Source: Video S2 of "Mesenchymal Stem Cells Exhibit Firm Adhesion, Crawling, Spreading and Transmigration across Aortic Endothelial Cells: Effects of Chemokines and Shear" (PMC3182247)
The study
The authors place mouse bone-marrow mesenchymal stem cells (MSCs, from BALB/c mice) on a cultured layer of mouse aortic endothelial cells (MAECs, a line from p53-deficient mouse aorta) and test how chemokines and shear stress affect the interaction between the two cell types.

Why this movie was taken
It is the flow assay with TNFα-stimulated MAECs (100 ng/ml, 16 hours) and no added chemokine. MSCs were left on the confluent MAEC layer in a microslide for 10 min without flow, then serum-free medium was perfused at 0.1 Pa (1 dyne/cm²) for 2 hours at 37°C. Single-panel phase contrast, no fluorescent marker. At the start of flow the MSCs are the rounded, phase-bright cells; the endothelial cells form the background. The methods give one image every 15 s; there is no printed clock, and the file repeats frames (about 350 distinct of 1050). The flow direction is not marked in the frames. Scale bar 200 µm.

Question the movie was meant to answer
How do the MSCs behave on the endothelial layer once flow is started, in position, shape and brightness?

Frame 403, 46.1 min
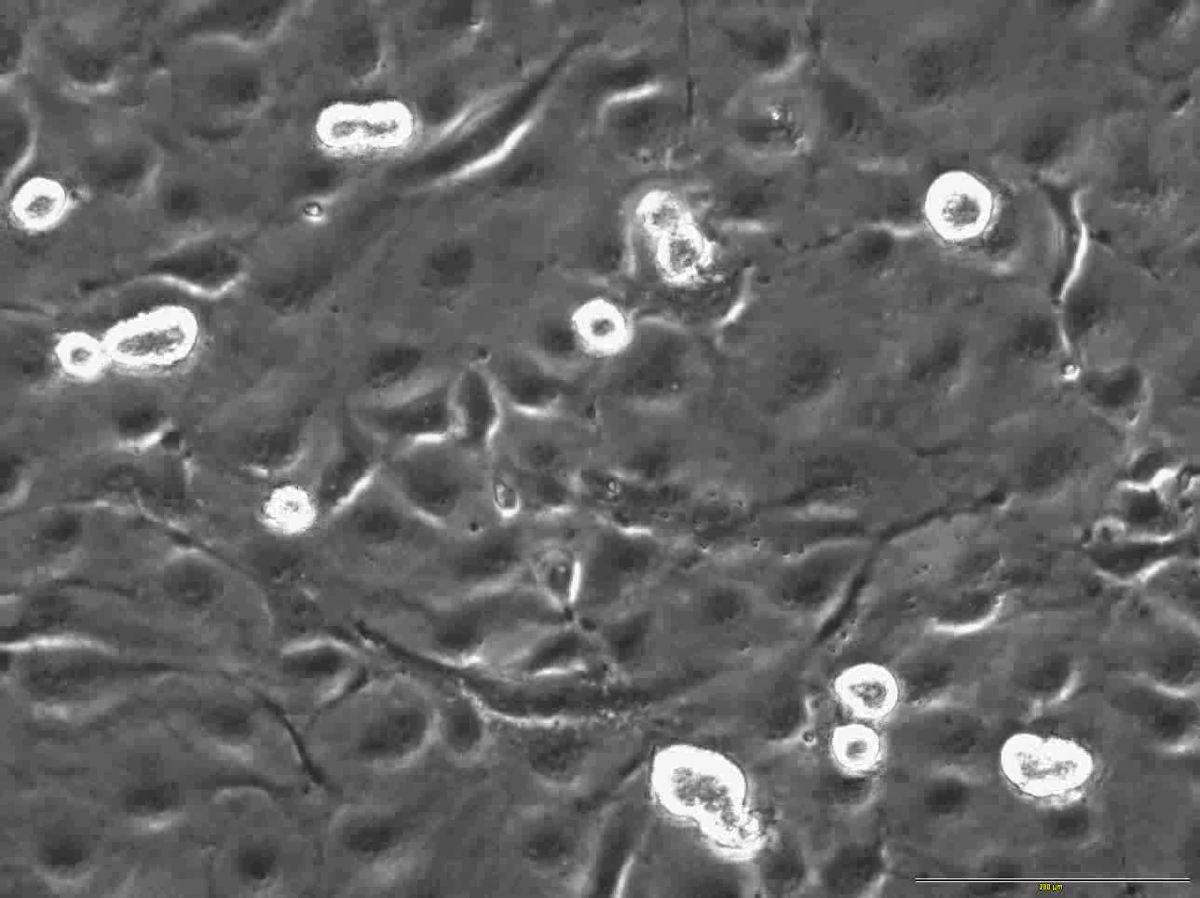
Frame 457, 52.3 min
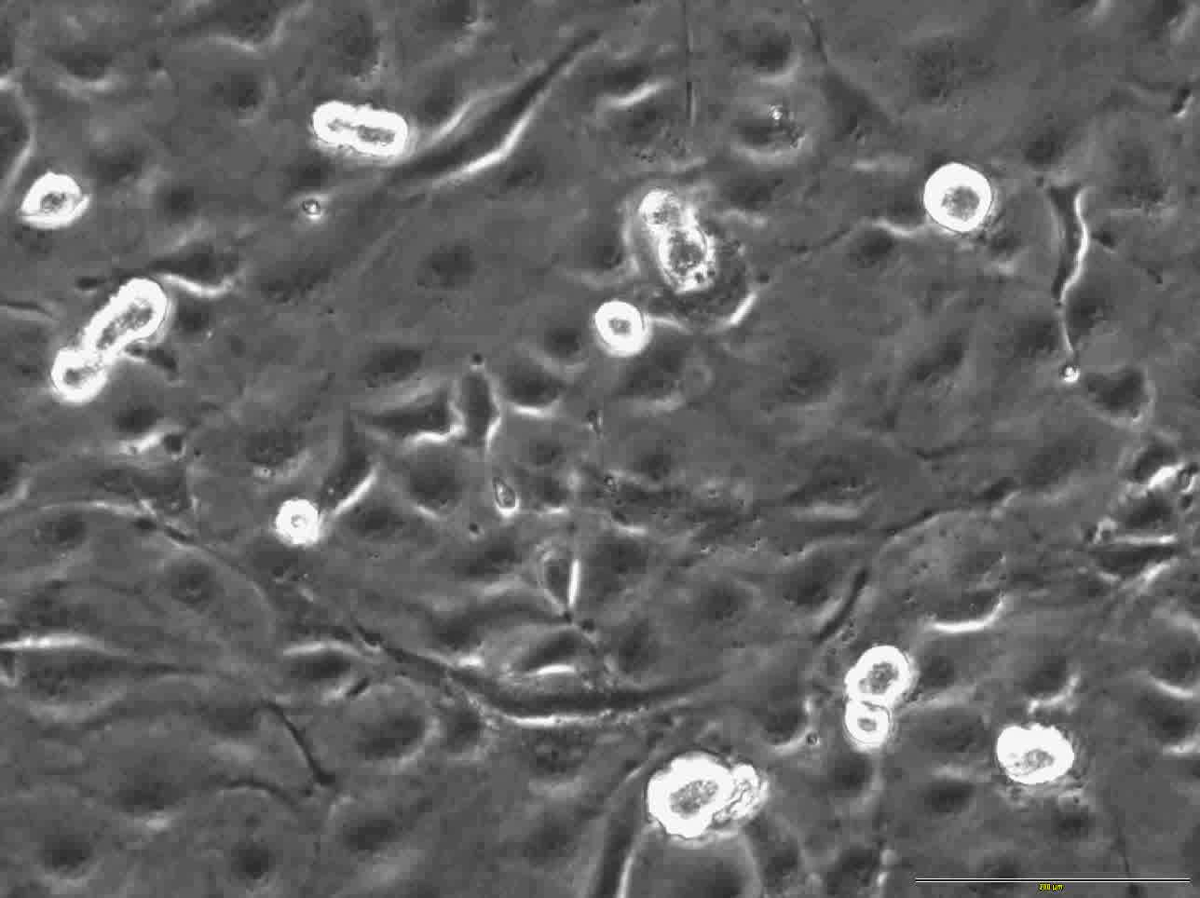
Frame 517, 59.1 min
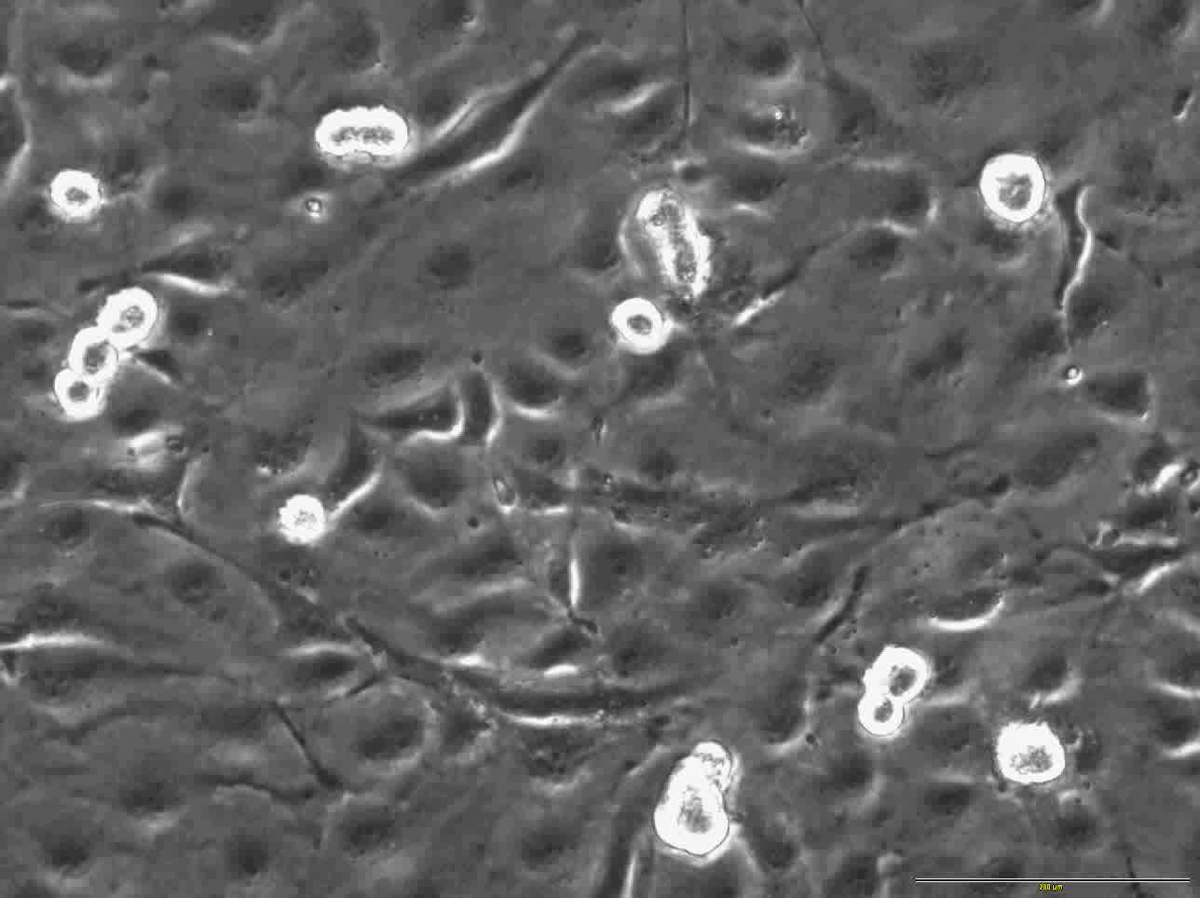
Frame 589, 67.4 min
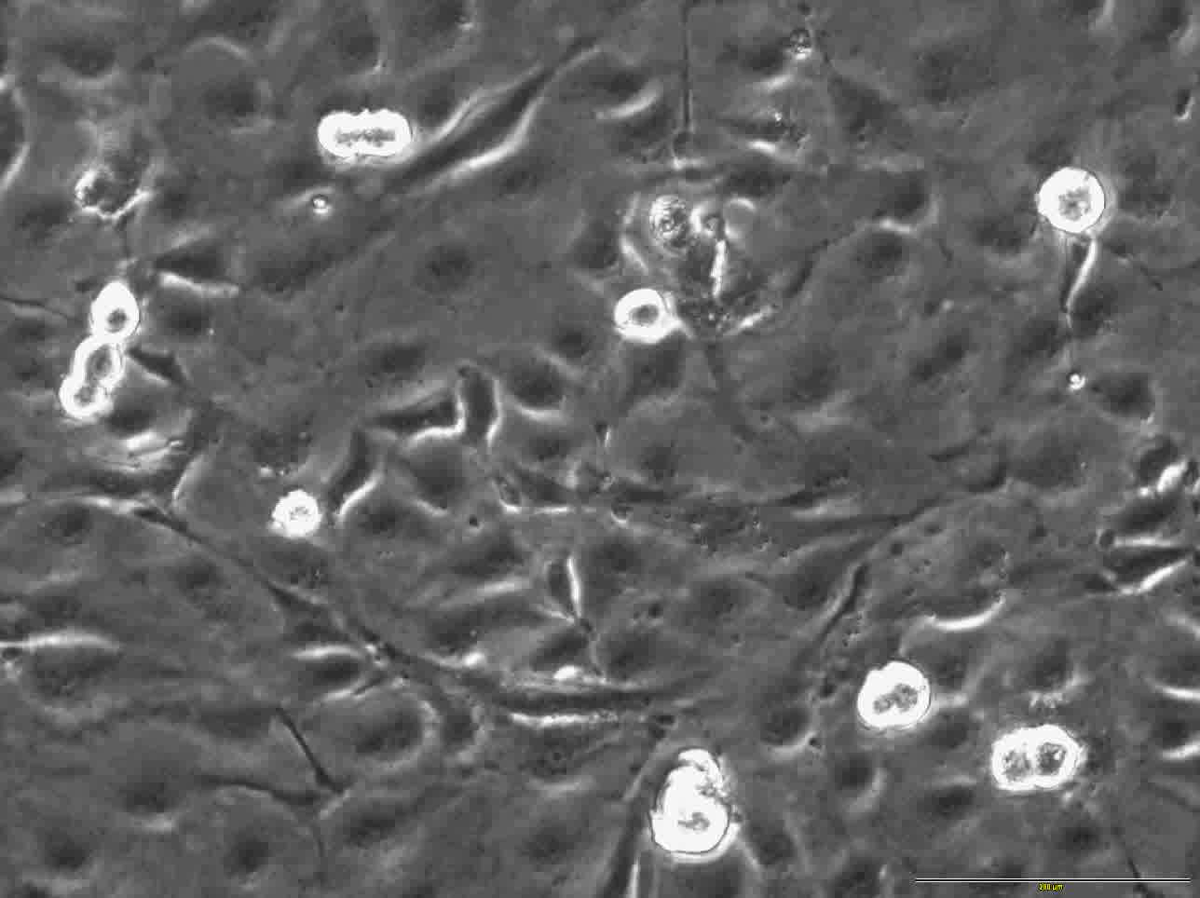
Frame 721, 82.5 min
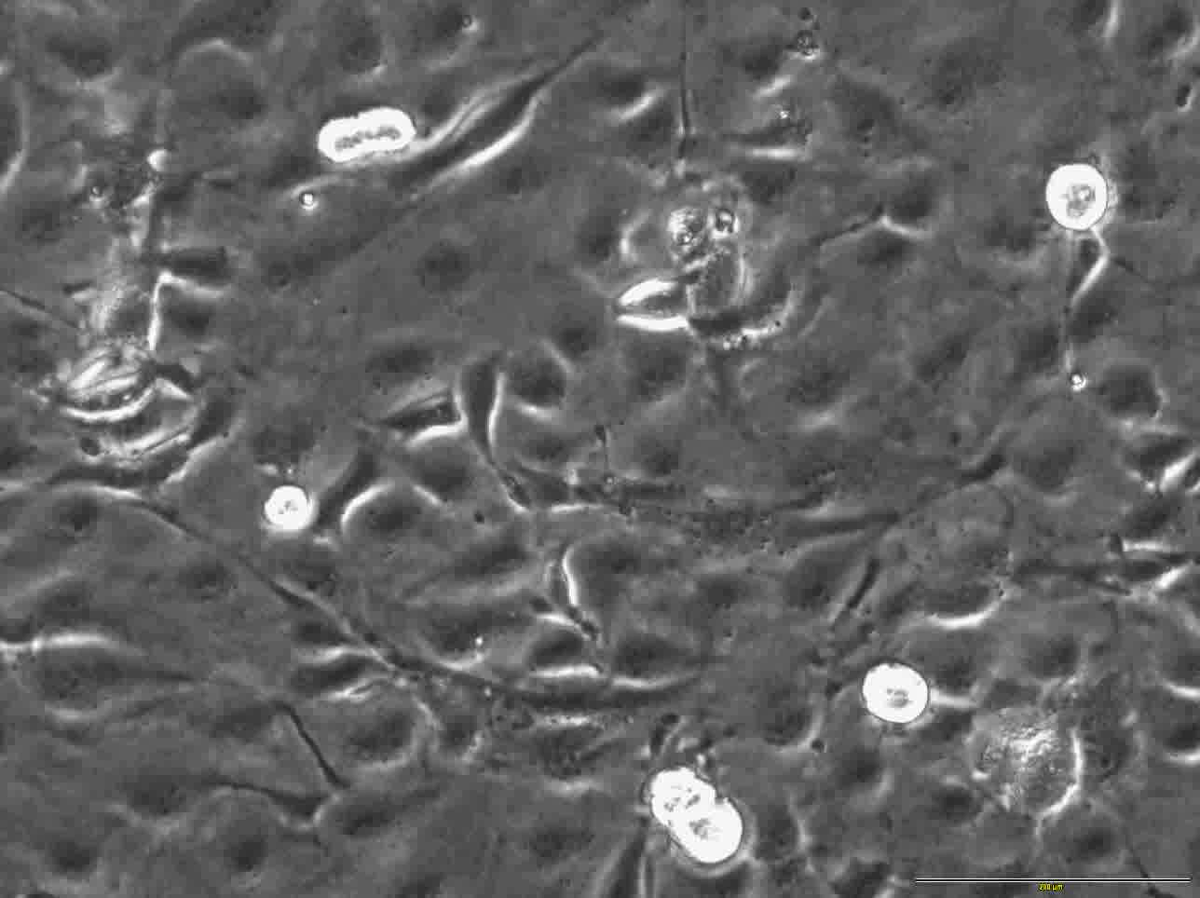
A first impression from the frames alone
Two MSCs meet, compact, share one outline with two dark centres, then become one smaller round body within minutes. Seen: the small MSC approaches the larger one, they touch by about 51 min, their cleft closes by 65 min, two dark centres share one outline at 67-75 min, and a single smaller round cell is present at 78.9 min and stays to the end. The two cells never reappear. Inference: cell-in-cell entry, fusion, stacking, or unnoticed loss of one partner to flow could each explain it. The drop in outline area of about a third fits loss or stacking better than simple fusion. If a cell was washed off, the statement that all clear losses fall before 14 min is wrong.

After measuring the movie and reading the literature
Two stem cells pack into one round outline
Two rounded mouse stem cells on a blood-vessel cell layer meet and come to look like one round body; no loss of a cell is visible, and tight packing is the likeliest reason because two neighbouring groups in the film later showed separate cells again, although this pair itself never clearly did.

Mesenchymal stem cells that settle on endothelium stay round for a while before they crawl or flatten. In this film two of them meet while still round. They touch at about 48-50 min, the cleft closes by about 65 min, two unequal dark centres lie in one outline, and the body is round at 78-83 min. This is one pair in one movie.

What cannot be settled comes first. Whether one or two membranes, and one or two nuclei, remain after 79 min needs labels that the film lacks. The two cells are not clearly seen apart again by the end.

Was one simply washed away? Probably not. The largest fall in area between kept images after 54 min is 172 pixels, while the small cell covers about 1573, and no departing body is seen. The trough at 79-83 min is weak evidence by itself: at the lowest threshold it is only 4% above the larger cell alone. The later recovery, to 35-42% above that cell, is stronger. Two cells rounded into one sphere at constant volume would cover 3228 pixels; the body ends at 3382. The trough is smaller than that, so some overlap in height, or contraction, is needed. The first reader was therefore right to consider stacking, but the area fall does not favour loss over fusion.

Did they become one cell? In two of three groups that came to share an outline, separate cells were seen again. The lower-right group was compact and rounded at 52-60 min and showed two ringed cells from about 67 min. The upper-left pair kept one smooth, elongated outline for about 85 min before a sphere reappeared. These controls are imperfect. The lower-right group began with three bodies and showed only two on reopening, and the upper-left pair was never round. The flagged body does elongate and become notched at 84-90 min, unlike a neighbouring single cell, but the third separation was not seen.

I put tight packing with overlap at about 70%, fusion at 12% and cell-in-cell entry at 8%. The mechanism is untested. In the chemokine movie neither of two contacting pairs merged; they flattened.

The paper and its four flow figures do not mention merging. Compaction of rounded fibroblasts is known, and MSC fusion and entosis are known with another partner. Only the setting is new. Merged pairs might affect per-cell counts, but the paper does not say how they were scored.

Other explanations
1) Cell fusion, about 12%. For: one outline, roughly conserved volume, no clear separation; the lower-right group's three-to-two count is also compatible. Against: single outlines came apart in 2 of 3 groups; spontaneous fusion is described as low efficiency. No marker.
2) Cell-in-cell entry, about 8%. For: the small core slides over the larger at frames 665-689, with a small bright spot in the core at 681-689; mouse MSCs can host ESCs by entosis; the trough area is below that of two rounded cells. Against: no persistent vacuole or crescent; the spot is gone within a few frames and can be a lens effect of an overlying cell.
3) Smaller partner slips under or spreads into the layer, about 5%. For: other MSCs spread. Against: no phase-dark spread cell appears round the body, unlike its neighbour at 75-82 min.
4) Loss to flow, about 2%. For: departure could fall between images; trough area at threshold 170 is close to the larger cell alone. Against: no step of the needed size, and the area recovers to 35-42% above the larger cell alone. The first reader's argument that the area drop favours loss over fusion fails, since rounding alone predicts about 20%; stacking remains favoured.
5) Optical or threshold artefact as the whole cause, about 1%: seen by eye and at three thresholds, though halo saturation hides the cleft. Remaining 2%: unspecified.

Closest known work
Nearest: PMC7787963 (opened), mouse fibroblasts in suspension aggregate and compact into a round body, linked to N-cadherin. Same: rounded mesenchymal-type cells assemble and compact. Differs: many cells, hours, low-attachment plates. Left as new: only the setting (a pair, on TNFα-treated endothelium, under low flow).
PMC5101832 (opened): mouse MSCs fuse with, or are entered by, mouse embryonic stem cells, shown with nuclear colours and time-lapse. Same: mouse MSC, fusion versus entosis. Differs: unlike partner, co-pelleted, labels that prove outcome.
PMC5505699 (opened): entosis between like epithelial cells driven by mitosis. Same: homotypic entry. Differs: human epithelial line, Cdc42 depletion, membrane and DNA markers.
Abstracts only: PMC6481720 (suspended doublets under mechanical shear); PMC8064946 and PMC6525826 (spontaneous spheroids of mouse bone-derived cells).

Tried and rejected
Departing body in frames 661-703: none. Step in area or position: none of the needed size. Counting dark cores to prove two cells: inconclusive, as the counter also merges cores in the known upper-left pair. Absolute size as proof of two cells: rejected. Lower-right group as a clean two-cell control: rejected, since it started as three bodies. Bottom clump as a further case: not counted, as it stays lobed and its cell number is unclear. Scripts 8 and 14 returned no output and were replaced by checks. Lower-right values are missing after about 76 min because that pair spreads and darkens.

